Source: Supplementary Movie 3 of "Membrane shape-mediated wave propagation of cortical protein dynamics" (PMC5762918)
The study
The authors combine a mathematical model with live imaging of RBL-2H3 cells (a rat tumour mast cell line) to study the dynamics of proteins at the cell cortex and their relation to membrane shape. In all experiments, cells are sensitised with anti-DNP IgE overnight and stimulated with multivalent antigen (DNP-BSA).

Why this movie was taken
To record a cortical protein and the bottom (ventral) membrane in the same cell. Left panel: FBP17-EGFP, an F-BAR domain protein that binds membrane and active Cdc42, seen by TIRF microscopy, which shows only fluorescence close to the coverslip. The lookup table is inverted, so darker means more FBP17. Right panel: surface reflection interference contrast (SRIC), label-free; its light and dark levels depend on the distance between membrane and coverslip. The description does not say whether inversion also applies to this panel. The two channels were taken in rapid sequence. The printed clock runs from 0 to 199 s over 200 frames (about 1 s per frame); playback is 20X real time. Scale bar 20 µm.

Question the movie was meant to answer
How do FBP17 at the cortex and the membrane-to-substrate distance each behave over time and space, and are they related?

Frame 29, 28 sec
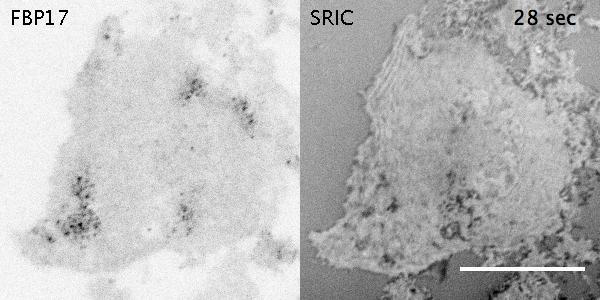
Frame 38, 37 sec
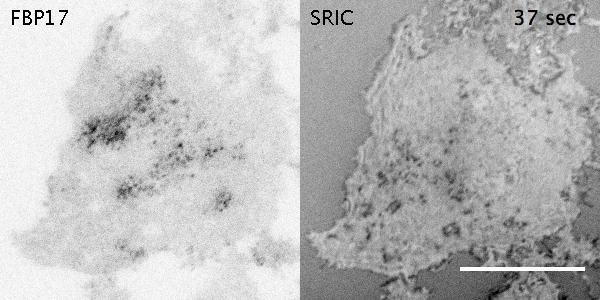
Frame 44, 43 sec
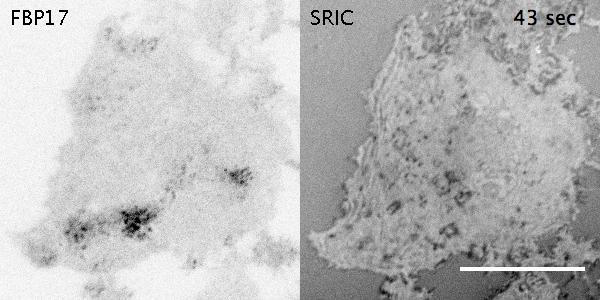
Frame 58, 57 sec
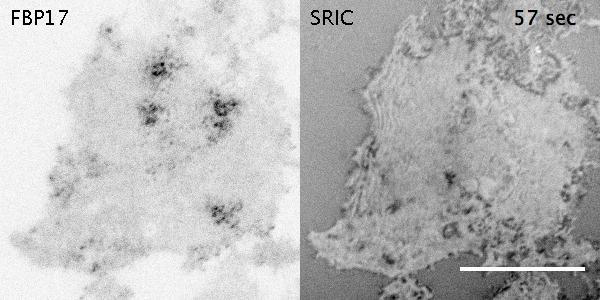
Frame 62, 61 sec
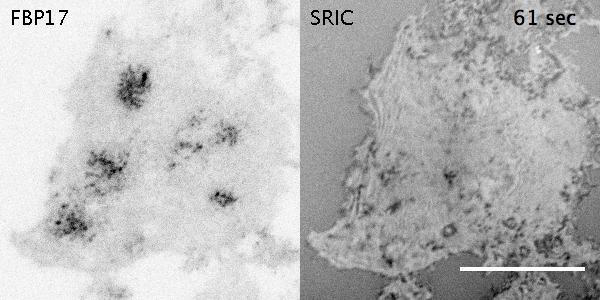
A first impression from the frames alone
A long-lived membrane ring matches a hole in the basal FBP17 signal, sometimes with an FBP17 dot at its centre. Seen: the dark SRIC ring (roughly 2 to 3 µm across by eye) stays in place from about 28 s to 199 s. In the FBP17 close-ups the same position is a pale disc at many times (28, 34, 57, 78-80, 90, 128, 152, 159-165, 176 and 193 s). In several of these (79, 90, 128, 152, 159 s) a single dark FBP17 dot lies in or beside its centre. At 155 and 185 s, puncta border the disc without filling it. The notes recorded the ring but not the FBP17 hole or dot. I see no clear hole in the sheets before the band crosses this area at about 17-22 s, so a wave-induced deformation may have failed to relax here. Established: TIRF dims where membrane leaves the coverslip, and FBP17 has been linked to podosomes and membrane invaginations. Inference: this could be a podosome-like unit, a stable invagination with an FBP17-coated neck, a vacuole pressing near the cortex, or a particle under the cell. A stable structure inside a travelling-wave cortex could act as an obstacle or anchor for waves.

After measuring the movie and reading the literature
A lasting membrane ring pulses with cortical waves
On the underside of one mast cell, a ring of apparently raised membrane about 3 micrometres wide stays in place for 200 seconds, widens with all seven passing waves of the protein FBP17, and has a fixed centre that lights up with each wave.

In this stimulated mast cell, FBP17 waves cross the ventral cortex about every 25-30 s. One spot near the lower margin stands out: in SRIC a dark ring with a bright centre, in FBP17 a pale moat around a dot. They overlap within one pixel and persist in 200 of 200 frames. This is one ring in one cell with SRIC.

What counts against the first reading comes first. The ring does not begin at 28 s; it is there at 0 s, so a wave was not seen to create it. Its size at 0-4 s is close to its later resting size; only the FBP17 moat deepened clearly, once, with the wave at 17-20 s. The dot's recurrence is shared by 15 of 238 other puncta, and other long-lived dark patches exist.

What remains is specific. The ring widens with seven of seven waves, from about 0.9-1.4 to 1.8 um radius, 4-11 s after FBP17 peaks around it. The dot, absent for 16 s, then fires with seven of seven local waves at a fixed position, with the highest mean contrast of all puncta compared.

The best reading is lifted membrane around a point near the glass. Away from the ring, resting FBP17 falls where SRIC is dark. Moat signal scales with its surround both at rest and during waves, suggesting TIRF dimming rather than a barrier, although rim blur is not excluded. The centre outshines the moat between flashes in both channels. Lifting and contact are inferred; cause and mechanism are untested. A particle under the cell, a podosome-like adhesion and a coated invagination remain open.

Movie 5 holds a weaker moat with a dot: dim in 100 of 100 pre-shock frames, firing in three of five waves, but chosen from 858 candidates and without SRIC. Movie 4 shows none among 548.

The source paper reports the height lag, models a residual bump that recruits F-BAR, and shows a different FBP17 hole that diverts waves, read as clamped. That hole has a flat trace and no visible dot; its timing did not match this movie well. Podosome work gives similar geometry without distinct FBP17 enrichment, and FBP17 clustering on curved membrane is established.

This is a real structure and a new case of known wave-membrane coupling. Membrane, actin and adhesion markers on a checked particle-free coverslip would decide its nature.

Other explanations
1. Particle or coverslip feature under the cell, cortex remodelled over it (20%). For: fixed place, present at 0 s, size at 0 s near the later resting size; FBP17 gathers on curved features (PMC12864879). Against: dot absent at 0-16 s; ring narrows to 5.8 px and widens with 7/7 waves. Not excluded.
2. Podosome-like adhesion (10%). For: central contact with invaginated ring (PMC7070051). Against: FBP17 not distinctly enriched there; no marker here.
3. Stable invagination with FBP17-coated neck (7%). Against: centre brighter than moat between flashes, which residual FBP17 could explain.
4. Vacuole near the cortex (under 3%). Does not readily explain dot and wave-locked radius.
5. Camera spot, drift or compression (under 1%). Dot absent for 16 s; drift 0.1 px or less; two channels.
6. Obstacle to waves: not supported (moat signal scales with the wave). Anchor for wave initiation: not tested.
7. Chance: a generic recurrent punctum (15 of 238) inside a generic dark patch. Weakened by 1 px centring and by the highest mean contrast of all puncta, not excluded for one site.

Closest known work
PMC5762918 (source; opened, passages and figures) is nearest: height lag, modelled residual bump, and a FBP17 hole that diverts waves. Left as new: a measured long-lived ring that breathes with 7/7 waves, carries the wave signal, and has a centred FBP17 site.
PMC7070051 (opened, passages): podosome core touches substrate, ring membrane invaginates; similar geometry, no waves, FBP17 not distinctly enriched.
PMC7140849 (opened, passages): theory of curved activators giving basal waves, with adhesion stabilising local protrusions; no such data.
PMC12864879 (opened, passages): FBP17/N-WASP hotspots on imposed curvature with Cdc42; reconstituted, no wave-driven recurrent dot.
PMC8479871, PMC11079865 (search abstracts only): curvature pins and guides PIP3 waves in Dictyostelium.

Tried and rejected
Origin at 28 s: rejected. Lasting doubling of the ring by one wave, claimed in my first draft: withdrawn, since 0-4 s radius is near later minima. Uniquely recurrent dot: withdrawn, 15 of 238 puncta match it. Fixed camera dot: rejected. Obstacle: not supported. Supp. Fig. 14 as the same spot: not supported. My first-draft result that no other movie repeats it came from a poor mask and was replaced (30 superseded by 42, 45); a plot in a check failed, its printed numbers stand.

